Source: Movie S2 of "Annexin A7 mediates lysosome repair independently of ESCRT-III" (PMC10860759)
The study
The authors damage lysosomes in cultured human cancer cells with LLOMe, a compound converted to a membrane-damaging form inside endolysosomal compartments, and test what the calcium- and phospholipid-binding protein Annexin A7 (ANXA7) does.

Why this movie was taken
ALG-2 is a known partner of ANXA7 in plasma membrane repair. MCF7 breast carcinoma cells were transfected with ALG-2 siRNA 72 h before LLOMe; a companion movie shows control siRNA. Cells transiently express EGFP-galectin-3 (green; marks leaky lysosomes by binding sugars exposed inside them) and ANXA7-mRFP (red). LLOMe (5 mM) was added after the first frame. Live spinning-disk confocal, single merged panel; printed clock 0 to 21.766 min. Stated rates: 1 frame per min (0–3 min), 2 (4–9), 6 (10–15), 2 (16–21). Scale bar 10 µm. The siRNA is not labelled in the frames; the match to Movie S2 rests on the file number, scale bar and timing.

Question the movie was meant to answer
How are ANXA7 and galectin-3 distributed before and after LLOMe in cells treated with ALG-2 siRNA?

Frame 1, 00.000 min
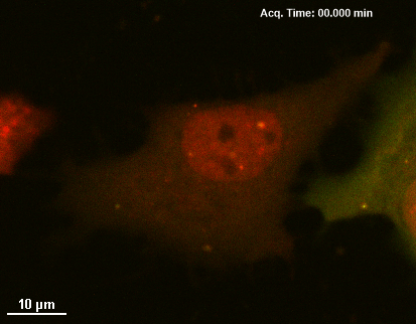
These MCF7 cells carry two soluble reporters that should stay off lysosomes while the membranes are sealed. Galectin-3 is kept from the lysosomal glycoproteins' sugars, which face the lumen, and binds them only when a hole is large enough to admit it. ANXA7 needs calcium to bind acidic phospholipids, so calcium escaping from a damaged lysosome could draw it there. LLOMe is known from other work to be polymerised by lysosomal cathepsin C into a membrane-breaking form. ALG-2, a calcium sensor that helps bring in ESCRT repair machinery, partners ANXA7 at plasma membrane wounds; the presumed knockdown here asks whether ANXA7 can reach lysosomes with less of it.

Before LLOMe, the central cell is at rest. ANXA7 fills its nucleus more strongly than its cytoplasm, sparing dark patches that are probably nucleoli, and no ring-like or widespread punctate recruitment is seen. Galectin-3 is diffuse, faint here and stronger in the right-hand neighbour, reflecting uneven transient expression. The left-hand cell expresses ANXA7 strongly. A few spots, some with both signals, already exist; they could be aggregates, autofluorescent material or rare damaged lysosomes, so only new spots will report LLOMe damage.

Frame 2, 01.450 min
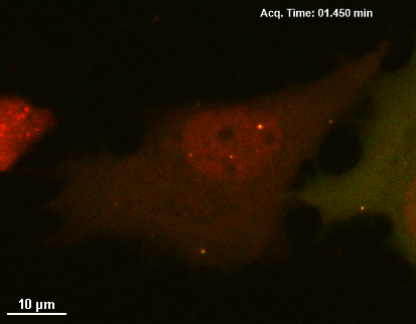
The cells have not yet shown a clear response to LLOMe, added at some point since the first frame. In the central cell, ANXA7 still fills the nucleus and spreads thinly through the cytoplasm, while galectin-3 remains diffuse there and in the right-hand neighbour, with no rings or crowd of new spots. Most lysosomes therefore probably have no holes large enough to admit galectin-3, although smaller leaks of protons or calcium would go unseen. A short lag is expected, because LLOMe must enter lysosomes and be polymerised by cathepsin C before it harms the membrane.

The few spots carrying both signals, over the nucleus, near the lower edge and in the neighbour, were mostly present before treatment. They look sharper now, as do the ANXA7 spots in the left-hand cell, which a slight focus shift could explain, along with the dimmer nucleus. One faint spot in the central cell's upper arm was not visible before, but a single spot could have moved into the focal plane and is not evidence of recruitment.

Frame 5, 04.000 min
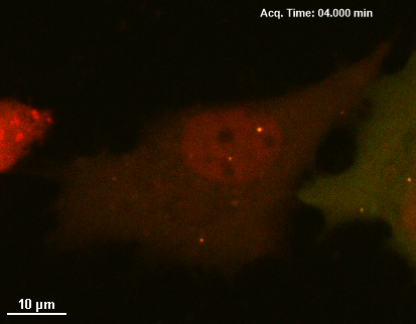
Galectin-3 still has no broad access to lysosomal lumens by 4 min, and ANXA7 has not gathered on lysosomes. Galectin-3 stays diffuse in the central cell and its right-hand neighbour, and ANXA7 still fills the central nucleus with no clear loss. The lag therefore continues, probably while LLOMe builds up and is polymerised; early small leaks, or quick resealing, would be invisible to galectin-3.

The spots carrying both signals are mostly mobile structures. The one in the central cell's upper arm has moved a few micrometres toward the tip, the one near the lower edge has drifted inward, and one in the neighbour has entered from the edge of the field. This suits vesicles carried along the cytoskeleton, though small aggregates could also move. Two faint spots are newly visible in the central cell, below the nucleus and in its left part. They could be the first damaged lysosomes, but are too few and weak to separate from structures moving into focus. In the left-hand cell, ANXA7 spots rearrange, but they predate treatment.

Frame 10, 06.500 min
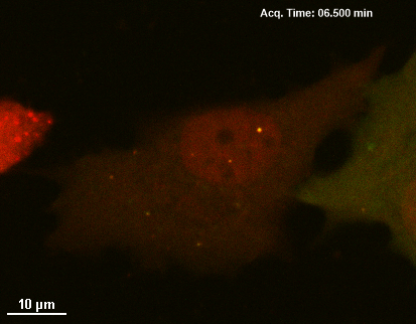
Galectin-3 is probably entering its first lysosomes, though most remain closed to it. In the central cell, the faint spot below the nucleus has stayed in place with both signals, so it is unlikely to be a passing vesicle, and a faint galectin-3 focus with no matching ANXA7 has settled in the left cytoplasm since about 5 min. In the right-hand neighbour, a small galectin-3 focus absent at 5.5 min appears at 6 min and is clearer at 6.5 min, also with little ANXA7. Such foci are what lysosomes with holes large enough for galectin-3 would look like, and the timing suits the expected lag while LLOMe is polymerised.

The central cell gains a brighter spot with both signals in its left cytoplasm, first clear at 6.5 min, so it could be fresh damage or a vesicle moving into focus. Another, mainly ANXA7, has sat at its upper-left margin since about 5 min; one spot is not recruitment. ANXA7 still fills the nucleus, with no rings or widespread spots, so any calcium leak so far has not visibly redistributed it.

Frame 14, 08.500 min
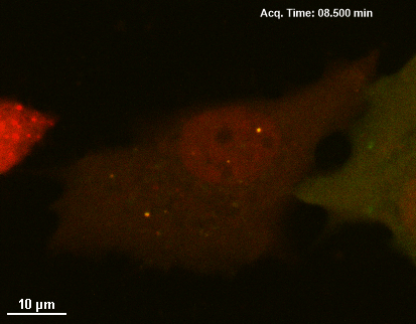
At least one compartment in the central cell is now gathering both reporters, probably a lysosome whose membrane is failing. The spot in the left cytoplasm that was ambiguous at 6.5 min has stayed almost in place while its ANXA7 signal rose about threefold and its galectin-3 signal about 2.5-fold over 2 min. The old spot over the nucleus held its brightness meanwhile, which favours accumulation over a passing vesicle or focus drift. Its ANXA7 share grows a little more than its galectin-3 share, as if ANXA7 kept loading onto a membrane already open to galectin-3, probably as calcium leaked out. One spot cannot establish that order.

Several fainter spots, some mainly ANXA7, have appeared below and to the left of the nucleus by 8.5 min, so damage may be starting to spread. An ANXA7 spot beside the nucleus at 8 min was not sustained. In the right-hand neighbour, the first galectin-3 focus persists and a second has appeared, strengthening the case for lysosomal holes there. Most ANXA7 remains diffuse, including in the nucleus, and no rings are visible.

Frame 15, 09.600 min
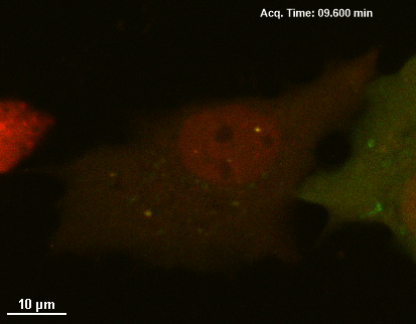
Galectin-3 now marks several more lysosomes, so LLOMe damage is no longer confined to isolated ones. In the right-hand neighbour, the first galectin-3 focus is brighter and the second site has become a small cluster, with fainter foci nearby; neighbouring lysosomes may be rupturing, or damaged ones gathering. In the central cell, several weak galectin-3 spots now lie along the lower side of the nucleus and in the cytoplasm below and left, where lysosomes often sit. The focus has probably shifted too, because diffuse galectin-3 rises in the neighbour while diffuse ANXA7 falls by about a fifth in the central cytoplasm, so some foci may have opened earlier and only now come into view.

ANXA7 does not visibly join most of these new spots. It remains diffuse and nuclear, with no rings, though weak or brief binding could be missed. The two-signal spots in the left cytoplasm have lost ANXA7 signal relative to galectin-3, but so has the old spot over the nucleus, and ANXA7 spots in the left-hand cell have blurred. This general loss therefore does not show that ANXA7 has left the compartment it was loading at 8.5 min.

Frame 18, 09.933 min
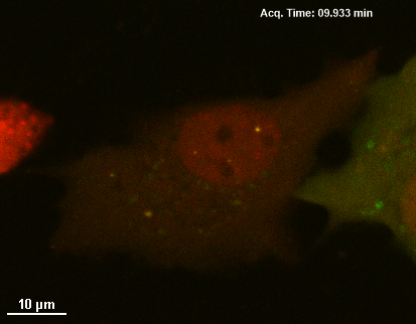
Galectin-3 stays bound to the lysosomes it had just entered, and over these 20 s no clear new wave of rupture begins. In the central cell, its weak foci below the nucleus and in the lower-left cytoplasm keep nearly the same positions. That persistence suits galectin-3 held on exposed luminal sugars better than passing noise. In the right-hand neighbour, the irregular galectin-3 cluster has drawn into a rounder main focus with fainter foci beside it, so damaged lysosomes there are probably shifting or gathering, though a tilt or change of focus could look similar.

ANXA7 still does not visibly follow galectin-3 to these sites, and it remains diffuse and nuclear in the central cell. A faint ANXA7-rich patch beside the neighbour's upper focus does not coincide with it and is too weak to call recruitment. In the left-hand cell, ANXA7 spots have sharpened again, which supports focus rather than loss of ANXA7 as the reason they blurred earlier.

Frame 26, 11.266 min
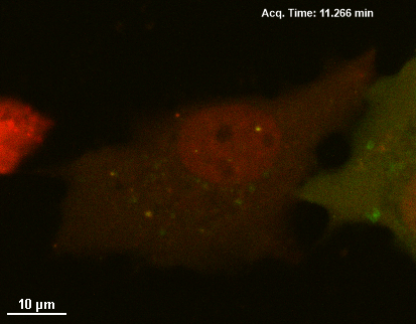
Galectin-3 is entering lysosomes gradually rather than in one burst, and those already open stay marked. In the central cell, distinct galectin-3 foci in the cytoplasm rise from about 12 to 16; those under the nucleus and in the lower-left cytoplasm persist, and the one at the lower-right nuclear edge becomes clearer. In the right-hand neighbour, the lower cluster stays bright while shifting slightly, and faint foci have gathered nearer its nucleus. Lysosomes probably fail one by one because they differ in LLOMe uptake or cathepsin C activity, though a small focus change could also reveal some foci.

ANXA7 makes no general move to these lysosomes but gathers at a few places. An ANXA7-rich spot returned at the upper-left nuclear margin at about 10.4 min and remains, with little galectin-3. Another small one, visible since about 10.6 min, brightens in place beside a galectin-3 focus in the left cytoplasm without overlapping it. In the neighbour, the weak ANXA7 patch beside the upper focus persists and a second is emerging, both about 2-3 µm from the upper galectin-3 focus. These could be compartments leaking only calcium, or unrelated vesicles. Most ANXA7 remains diffuse and nuclear.

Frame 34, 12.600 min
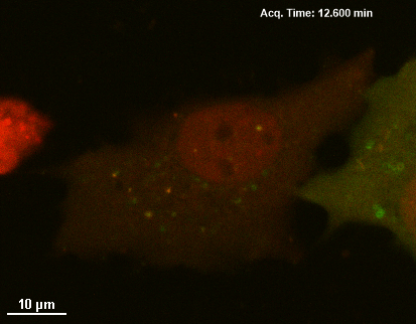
Galectin-3 is spreading to more lysosomes, while those already open stay marked at about the same brightness. Distinct foci in the central cytoplasm rise from about 16 to 21 and in the right-hand neighbour from about three to seven. The central foci under the nucleus hold their places. In the neighbour, the lower focus moves slightly inward and the patches near the nucleus now resemble small rings. Rings would suit galectin-3 lining the inner face of swollen lysosomes, although clustered small lysosomes could look alike.

ANXA7 is now gathering at several sites. A barely visible spot left of the central nucleus becomes distinct by about 12.4 min and brightens by 12.6 min, with some galectin-3 signal; this could be ANXA7 drawn to leaking calcium, or a vesicle coming into focus. The small ANXA7-rich spot in the left cytoplasm has brightened steadily in place and gained weak galectin-3, which favours gradual loading over a passing vesicle. In the neighbour, the ANXA7 patches strengthen with little galectin-3, so they may be compartments leaking calcium but closed to galectin-3, or an unrelated organelle. Counting older spots, roughly four in ten galectin-3 foci in the central cell carry ANXA7, but few in the neighbour do. Most ANXA7 stays diffuse and nuclear.

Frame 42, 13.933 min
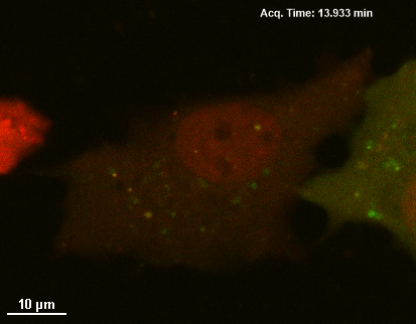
Galectin-3 continues to enter lysosomes in the right-hand neighbour, while damaged sites there are rearranged. A small focus near its upper edge, faint at 12.6 min, persists, and the patches by its nucleus now form an irregular cluster with one sharp bright point, which weakens my suggestion of swollen, ring-lined lysosomes. The bright lower focus has stretched into two adjoining parts, probably clustered lysosomes shifting apart. In the central cell, the foci under the nucleus persist, as expected if galectin-3 stays bound to luminal sugars.

ANXA7 does not stay at every site it reaches. The spot left of the central nucleus stretches and, between 13.1 and 13.3 min, becomes a string of faint specks about 2 µm long, so a vesicle breaking up explains its loss better than a simple release of ANXA7. In the neighbour, a galectin-3 focus appears at 13.6 min with weak ANXA7 that about doubles by 13.9 min, which suits ANXA7 loading onto a membrane already open to galectin-3. The small ANXA7-rich spot in the central left cytoplasm also gains both signals, and the neighbour's ANXA7 patches persist with little galectin-3. About a third of the central cell's galectin-3 foci carry ANXA7; most of the protein remains diffuse and nuclear.

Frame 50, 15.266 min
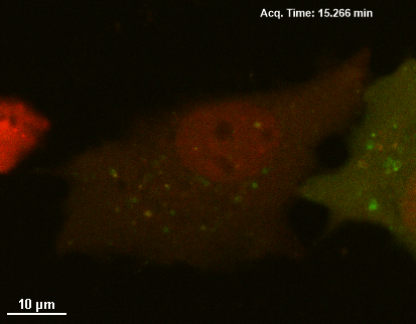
Galectin-3 stays on the opened lysosomes, which keep shifting and clustering; few new ones rupture over this interval. In the right-hand neighbour, the two-part lower focus moves inward by 1-2 µm and looks like one compact focus by about 15.1 min, as if two damaged lysosomes had come together, though one may simply lie behind the other. Galectin-3 foci near the nucleus again surround a darker centre, so a swollen lysosome remains possible, as does a cluster. A small focus is now distinct just above the upper one.

ANXA7 binding looks brief at one damaged lysosome. The neighbour's two-signal spot loses its ANXA7 between 14.4 and 14.8 min, after about half a minute, while its galectin-3 is unchanged; release of ANXA7, perhaps as calcium fell or the membrane resealed, fits better than focus. Its galectin-3 fades only later. In the central left cytoplasm, galectin-3 has strengthened beside an older two-signal spot until the two touch or partly overlap, perhaps docked compartments. The smaller ANXA7-rich spot that was loading nearby moves 2 µm toward the nucleus between 14.6 and 14.9 min, as a carried vesicle would. The ANXA7 spot at the upper-left nuclear margin fades. Most ANXA7 remains diffuse and nuclear, although a third or more of the central foci carry it.

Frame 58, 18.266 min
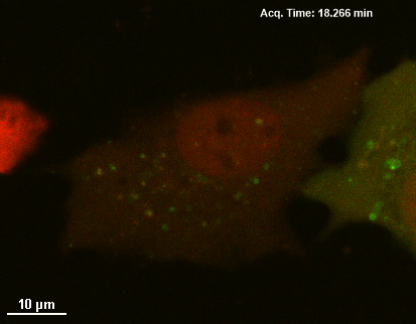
Galectin-3 keeps marking damaged lysosomes as they move apart and regroup, with slow new rupture. In the left cytoplasm, the older two-signal spot parts from its galectin-3 neighbour between 16.3 and 16.8 min and ends about 2.5 µm away. They were therefore probably two compartments in contact or overlapping, although one compartment dividing is possible. A galectin-3 focus left of the nucleus strengthens from about 16.3 min and stays distinct, suggesting another lysosome has opened.

In the right-hand neighbour, the lower focus is again two-part by 15.8 min and ends as a bright spot nearer the cell edge with a fainter one above. The joining I suggested at 15.1 min was thus not lasting fusion. The ring-like cluster near the nucleus becomes more compact, which fits lysosomes gathering or a focus change.

ANXA7 shows as more small spots in the central cell, mostly left and below left of the nucleus, and most of these sit on galectin-3 foci, so it is reaching some damaged lysosomes. Around four in ten foci there now carry it, against few in the neighbour, whose ANXA7 patches lie beside galectin-3. Most ANXA7 is still diffuse and nuclear. Its spots blur in the left-hand cell, so weak binding could be missed.

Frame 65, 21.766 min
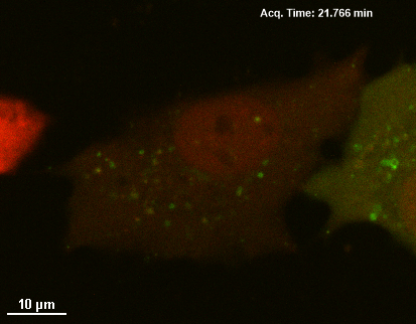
Galectin-3 is still reaching a few more lysosomes as recording ends. In the right-hand neighbour, small foci become clearer above the nucleus, and the compact cluster again shows a darker centre, now with a short extension. That again makes a swollen lysosome plausible, though grouped small ones could look the same. In the central cell, foci under the nucleus persist. A galectin-3 focus that is clear in the left cytoplasm at 21.8 min is probably one that had been moving along the nearby margin.

The two-signal spot there resolves into two by about 19.3 min, and the smaller part ends beside its galectin-3 neighbour. This could be one compartment dividing or two vesicles parting.

ANXA7 now sits at 10-13 of about 30 galectin-3 foci in the central cytoplasm, where chance overlap would give about one, but at only about two of 12 in the neighbour. Most of the central cell's distinct ANXA7 spots are on galectin-3 foci, so ANXA7 does reach some damaged lysosomes with ALG-2 presumably depleted, although the bulk of it stays diffuse and nuclear. Some spots may still be the inert aggregates that overexpressed ANXA7-RFP can form (PMC6491720). Whether losing ALG-2 changes this needs the control.

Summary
Galectin-3 reports lysosomal holes because it binds luminal sugars only once the membrane admits it; ANXA7 would report calcium-driven binding to damaged membrane. At 0 min galectin-3 was diffuse, and ANXA7 was enriched in the central nucleus with a few pre-existing spots. Little changed by 4 min, probably while LLOMe was entering lysosomes and being polymerised. Faint persistent foci then appeared in the central cell, one with both signals below the nucleus from 3 min and one of galectin-3 alone from about 5 min, and in the right-hand neighbour at 6 min. Lysosomes opened gradually: the central cytoplasm held about 12 distinct galectin-3 foci at 9.9 min, 24 at 13.9 min and 30 by the end. Most marked sites persisted while shifting and regrouping. ANXA7 stayed mainly diffuse and nuclear, but it loaded onto a galectin-3 spot between 6.5 and 8.5 min and by the end sat at 10-13 of the 30 central foci. In the neighbour, few foci carried it, and patches of ANXA7 built up beside galectin-3 instead. A focus change between 8.5 and 9.6 min and probable bleaching limit the reading of weak ANXA7 signals.

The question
Largely answered for these cells. Before LLOMe (0 min), galectin-3 is diffuse and ANXA7 is mainly nuclear and diffuse, with a few spots. After LLOMe, galectin-3 gathers on discrete compartments, presumably damaged lysosomes (9.9, 13.9 and 21.8 min). ANXA7 joins a third or more of them in the central cell, well above chance, and most of that cell's distinct ANXA7 spots lie on galectin-3 foci. ANXA7 can therefore reach some damaged lysosomes with ALG-2 presumably depleted. In the companion control-siRNA movie, about 15-18 of 57 foci carry ANXA7 at the end, so these two movies give no sign that ALG-2 is needed. One main cell each, with different expression, cannot exclude a partial or kinetic effect; that needs proof of knockdown and more cells. The movie does not show whether lysosomes are repaired, since galectin-3 can remain after resealing.

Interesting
Lysosomes opened at different times, from about 3-6 to beyond 18 min. They may differ in cathepsin C activity or LLOMe uptake. The staggering is fairly certain, though focus changes could delay detection; a cathepsin activity probe, a lysosome marker and z-stacks would test this.

ANXA7 can be brief at a damaged lysosome. In the neighbour, a galectin-3 focus appeared at 13.6 min, its ANXA7 about doubled by 13.9 min and was lost between 14.4 and 14.8 min while galectin-3 was unchanged. This could be calcium falling after resealing. The sequence is clear at this one site, its meaning is not; faster imaging with a calcium reporter and a lysosome marker could test it. Brief binding would also make the number of lysosomes that ever recruit ANXA7 larger than any single frame shows.

A galectin-3 cluster near the neighbour's nucleus repeatedly showed a darker centre (12.6, 15.3 and 21.8 min). It may be a swollen lysosome lined by galectin-3, or several small ones grouped together. The pattern is moderately certain, its meaning is not; LAMP1 labelling with correlative electron microscopy would resolve it.

